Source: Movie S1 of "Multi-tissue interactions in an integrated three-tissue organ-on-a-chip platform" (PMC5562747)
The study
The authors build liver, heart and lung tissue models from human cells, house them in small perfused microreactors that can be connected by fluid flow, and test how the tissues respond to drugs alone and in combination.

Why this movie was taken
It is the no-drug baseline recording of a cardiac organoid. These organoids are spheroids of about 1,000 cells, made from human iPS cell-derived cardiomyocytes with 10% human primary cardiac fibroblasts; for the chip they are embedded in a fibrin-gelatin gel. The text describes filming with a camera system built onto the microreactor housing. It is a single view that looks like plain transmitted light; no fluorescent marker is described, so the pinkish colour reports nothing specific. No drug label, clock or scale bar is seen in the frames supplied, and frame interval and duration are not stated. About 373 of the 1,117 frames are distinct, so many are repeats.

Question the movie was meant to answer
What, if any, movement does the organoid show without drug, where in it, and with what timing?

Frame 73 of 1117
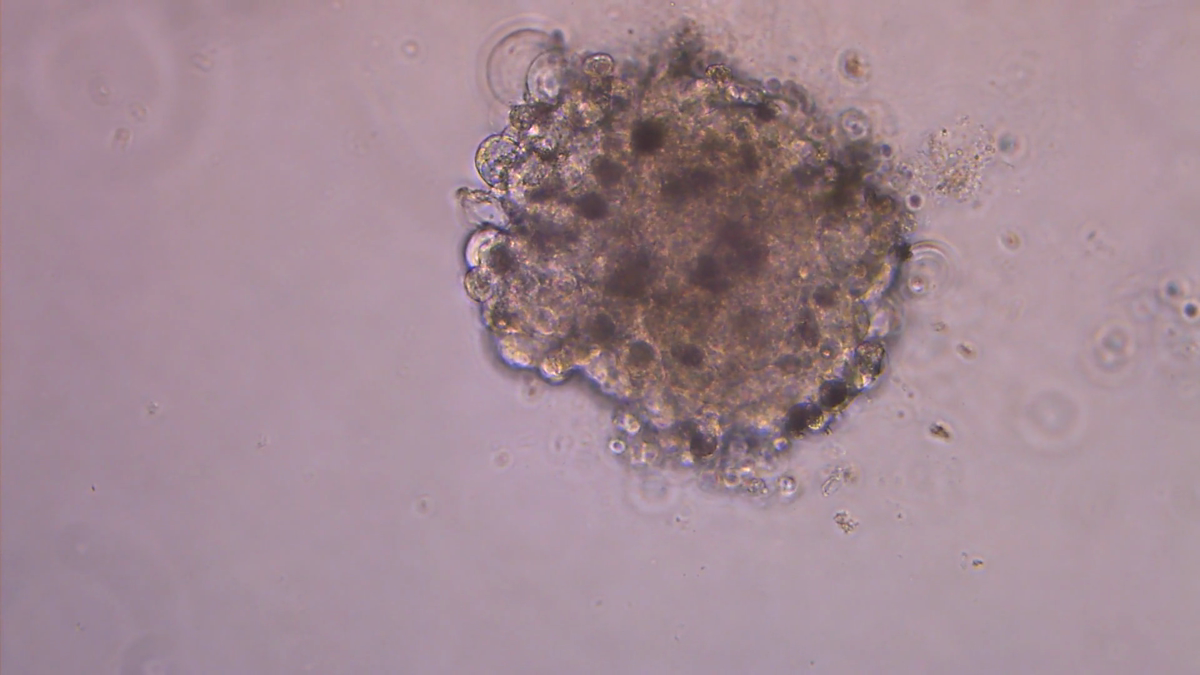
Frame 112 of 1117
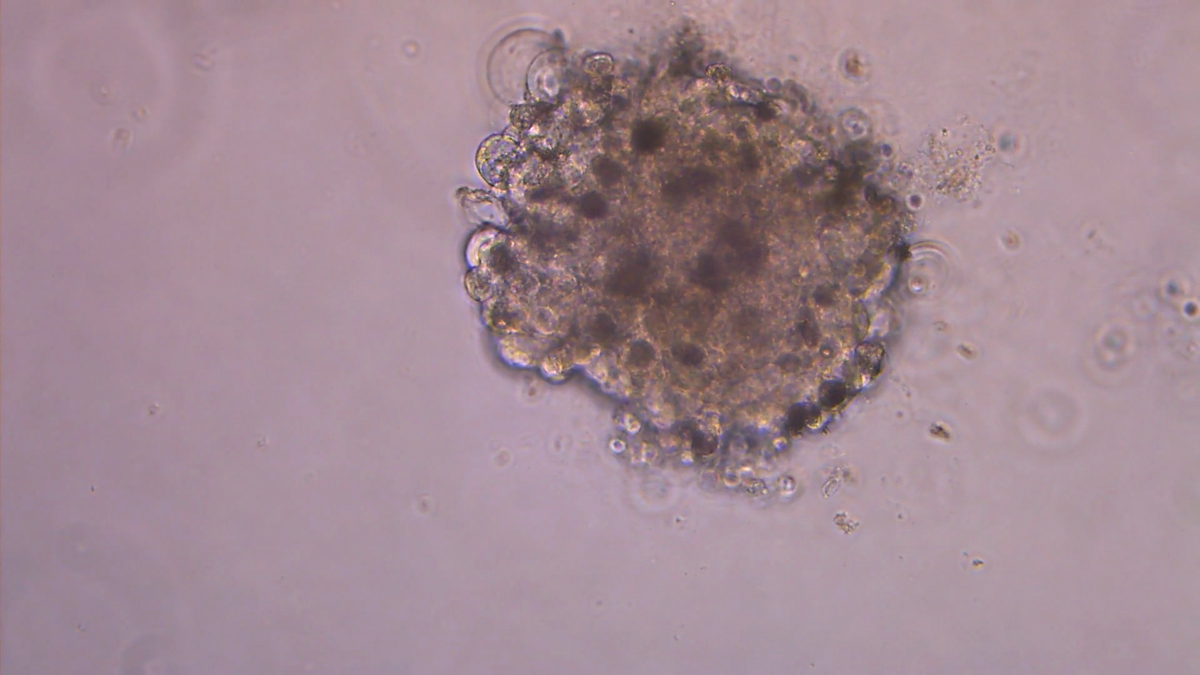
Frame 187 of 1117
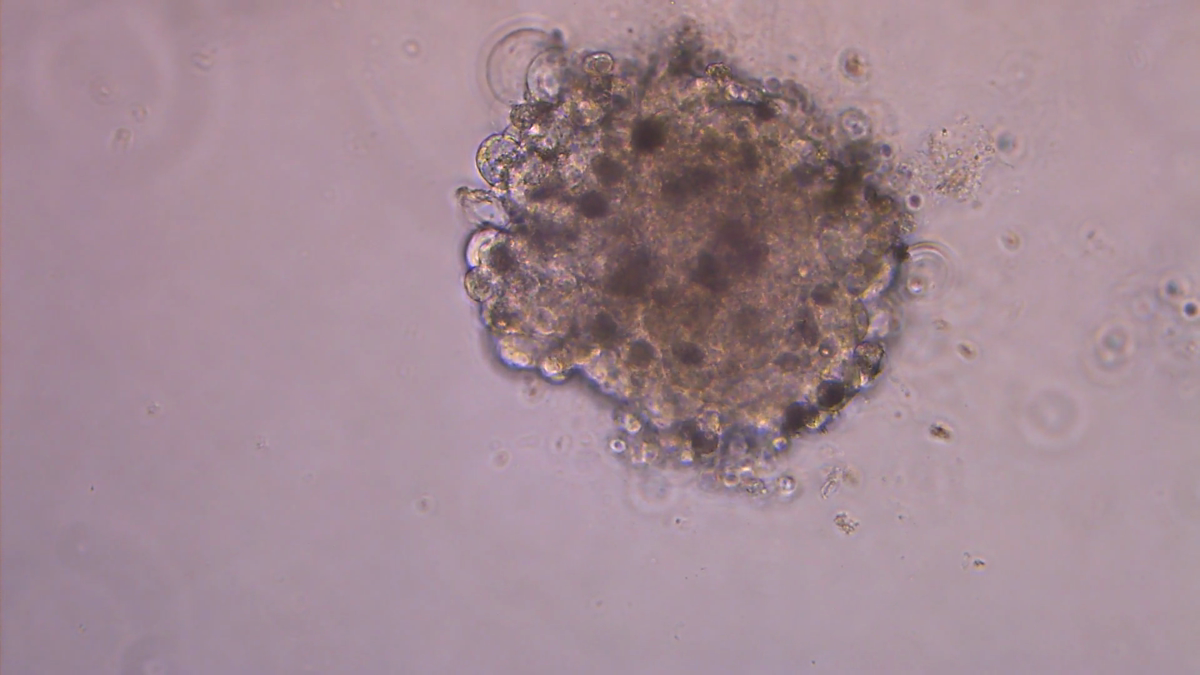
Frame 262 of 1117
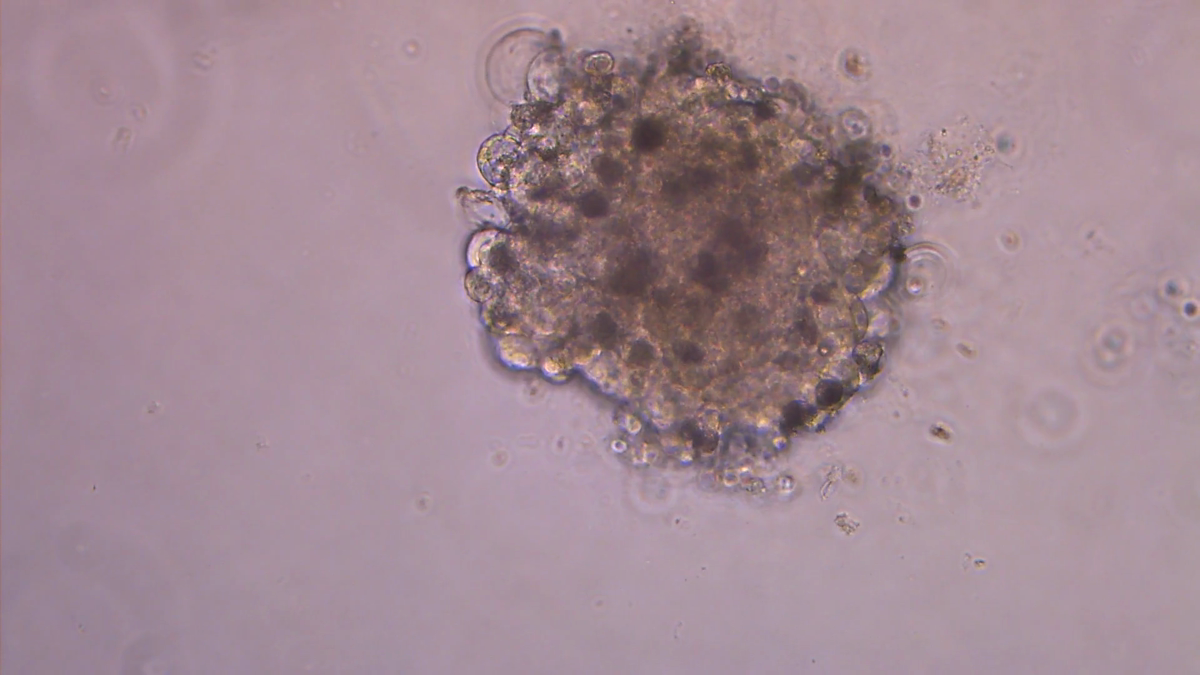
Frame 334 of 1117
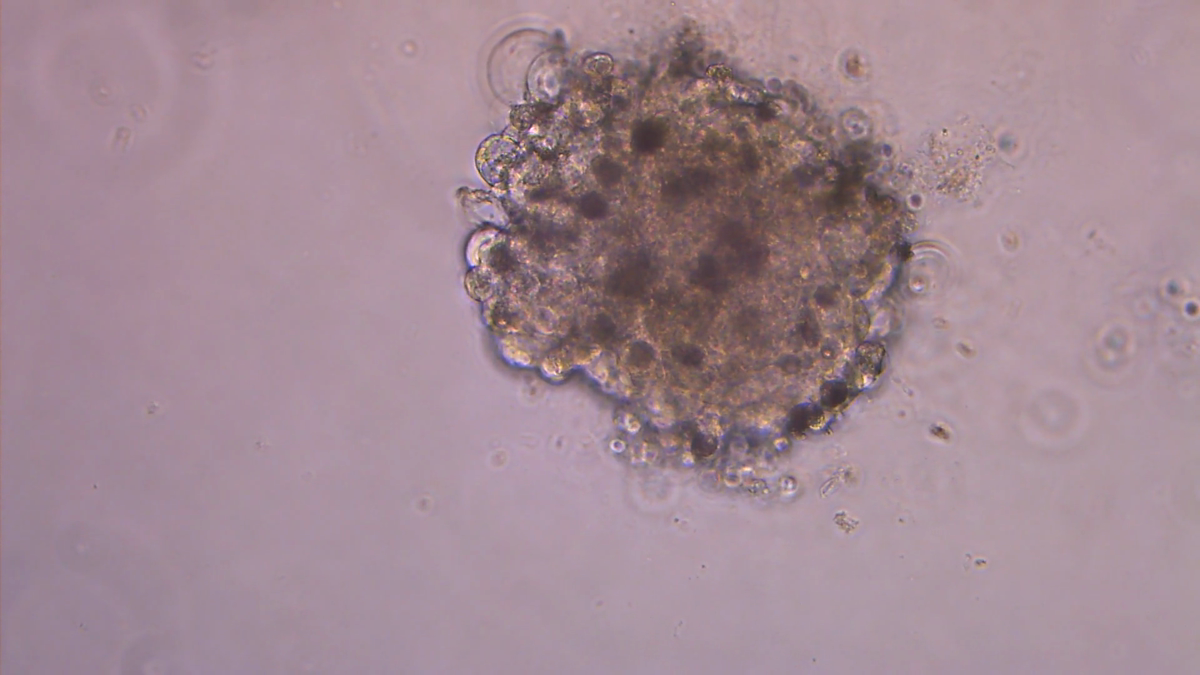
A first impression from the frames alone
Regions beat in a repeated order, but a rolling-shutter camera could produce part of the same order. Seen: across fifteen beats the dense-body edge leads the side rim by about one frame on the rise and one to two on release, and cells near the large blebs lag by about three. Single frames show it too: at 859, 935 and 1009 to 1024 different regions are at different fractions of their own stroke. Established knowledge: cardiomyocytes conduct through gap junctions, so excitation can spread from a starting site. Inference: this may be a wave starting near the dense-body edge. A lighter load there, or passive dragging of the bleb side, could also do it. A camera reading rows from top to bottom would make lower regions look early and upper ones late, which matches this arrangement. With only about one distinct image in three frames, readout could at most cover about three file frames over the full picture height, so it could explain much of the small lead but probably not the whole three-frame lag.

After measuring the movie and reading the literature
Parts of a heart organoid contract unevenly
In all fifteen beats of this one lab-grown heart organoid, the lower-right side tightens about two video frames before the left side, which is not a camera scanning effect; on the left the gap looks more like slower tightening than a late start, but the cause was not tested.

What is missing comes first. There is no voltage, calcium or pacing here, the camera could not be turned, the shift-versus-stretch test was run on pooled beats of one organoid, and the supplementary figure pages were not opened. Cause is therefore inference.

The organoid beats regularly: fifteen contractions 74.9 +/- 2.1 file frames apart. The reader's fixed order is real. The lower-right dense-body side reaches half-stroke first, the right rim 0.7 frame later and the left bleb region 2.5 later; the bleb region releases about 3 frames later. Two limits: on release the dense-body edge does not lead the right rim, and the long release belongs to the bleb region, not the whole left side. Displacement tracking gives a similar left-right lag.

The camera is not the main cause. In the same image rows, left lags right in 15 of 15 beats in all nine block rows from 204 to 396, by 0.9 to 3.8 frames. In the left and middle thirds timing barely changes with row. Higher up the comparison is mixed: left later in two rows, earlier in three, level in one. In S4 the weak row trend has the opposite sign, though orientation there is unknown.

Is it a travelling wave? On the left, probably not mainly. The left-right gap grows from 0.7 frame at 10% to 2.4 at 80% of the stroke. Slowing the lower-right waveform 1.8-fold fits the left half about seven times better than delaying it. But 37 of 142 late blocks prefer a delay, the upper right and top need 1.3 and 0.9 frames of delay, and the order with distance is already as strong at 10% rise as at half-rise. Sequential activation of upper regions remains open. Published organoid conduction of several cm/s would cross a small spheroid within a frame; that is inference without calibrated time or size. Film cannot separate intrinsic speed from load or early dragging.

Other movies show repeatable regional timing in 3 of 3, but a comparable rise order only in S4.

The authors already describe 'visualization of beat propagation'; Fig. 3c shows the right rim of this same organoid moving, and S2 moves right to left in 7 of 7 beats. A paper using the same code labels initiation, propagation and culmination, and contraction order departing from electrical order is known in cell sheets. What remains is a modest caution, from one organoid, about reading moving pixels as conduction.

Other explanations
1. Activation wave from near the lower-right edge. For: timing rises with distance from (800,360), Spearman 0.62 at 10% and 0.60 at half-rise; residual delays at top and upper right, and 37 of 142 late blocks preferring a shift; S2 moves right to left. Against: pure delay fits the left half about 7 times worse than stretch; a delay this long would imply very slow conduction (inference). About 30% as main cause, more likely in the upper right.
2. Rolling shutter. For: the camera uses a CMOS webcam sensor (row-by-row readout is an inference); timing correlates with row (r -0.37 at half-rise) and the right third has -0.69 frame per 100 rows. Against: 0.9-3.8 frame differences within the same rows, near-flat row slope in the left and middle thirds; weak row trend of opposite sign in S4, though camera orientation may differ. About 3%; skew of about 0.1 frame per 100 rows is not excluded. Rotation or a global shutter was not available.
3. Passive dragging or load as the sole cause. For: nothing here separates it from intrinsic speed differences. Against: the bleb region stays contracted about 3 frames after the lower right has half-released; but the lower left rim does not. About 10%.
4. Measurement nonlinearity, drift or compression. Against: no correlation of timing with signal size (-0.007), same lag from displacement tracking, baseline reset every beat. About 2%.

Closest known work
Nearest: PMC5618030 (passages opened), same MATLAB code files on cardiac organoids; its Fig. 1D legend marks beat initiation, propagation across the organoid and culmination at the opposite end. Same: a visible order across one organoid. Differs: thresholded pixels; no delays and no shutter or shift-versus-stretch test in the passages read.
PMC7511828 (passages opened): in spontaneously beating hiPSC-CM sheets excitation spreads unidirectionally, yet contraction starts from multiple sites and need not follow electrical order. Same principle; 2D with electrodes.
PMC5583397 (passages opened): brightfield flow separates active from passive motion and resolves contractile waves in 2D cultures.
PMC11838751 (passages opened): electrical activation maps on 3D cardiac organoids, median 3.7-4.8 and mean 5.1-6.3 cm/s; no motion timing in passages read.
PMC10643565 (passages opened): contraction differs with depth and orientation in 3D clusters.
Left as new: only the delay map with same-row shutter control and the shift-versus-stretch comparison, in one organoid.

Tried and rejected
Dense ILK flow against a fixed reference was unreliable in empty background and found only 6 of 15 beats; dropped. First tracking call failed on an argument error; rerun in a check, analysed in a check, whose map figure failed but numbers stand. Row-only order rejected by same-row and within-third tests. Signal-size saturation rejected. Pure shift rejected for left half and right rim, not for upper right or top. Repeated-frame budget not supported during beats. Movie 5 after about frame 1110 is camera movement and blank frames; excluded.

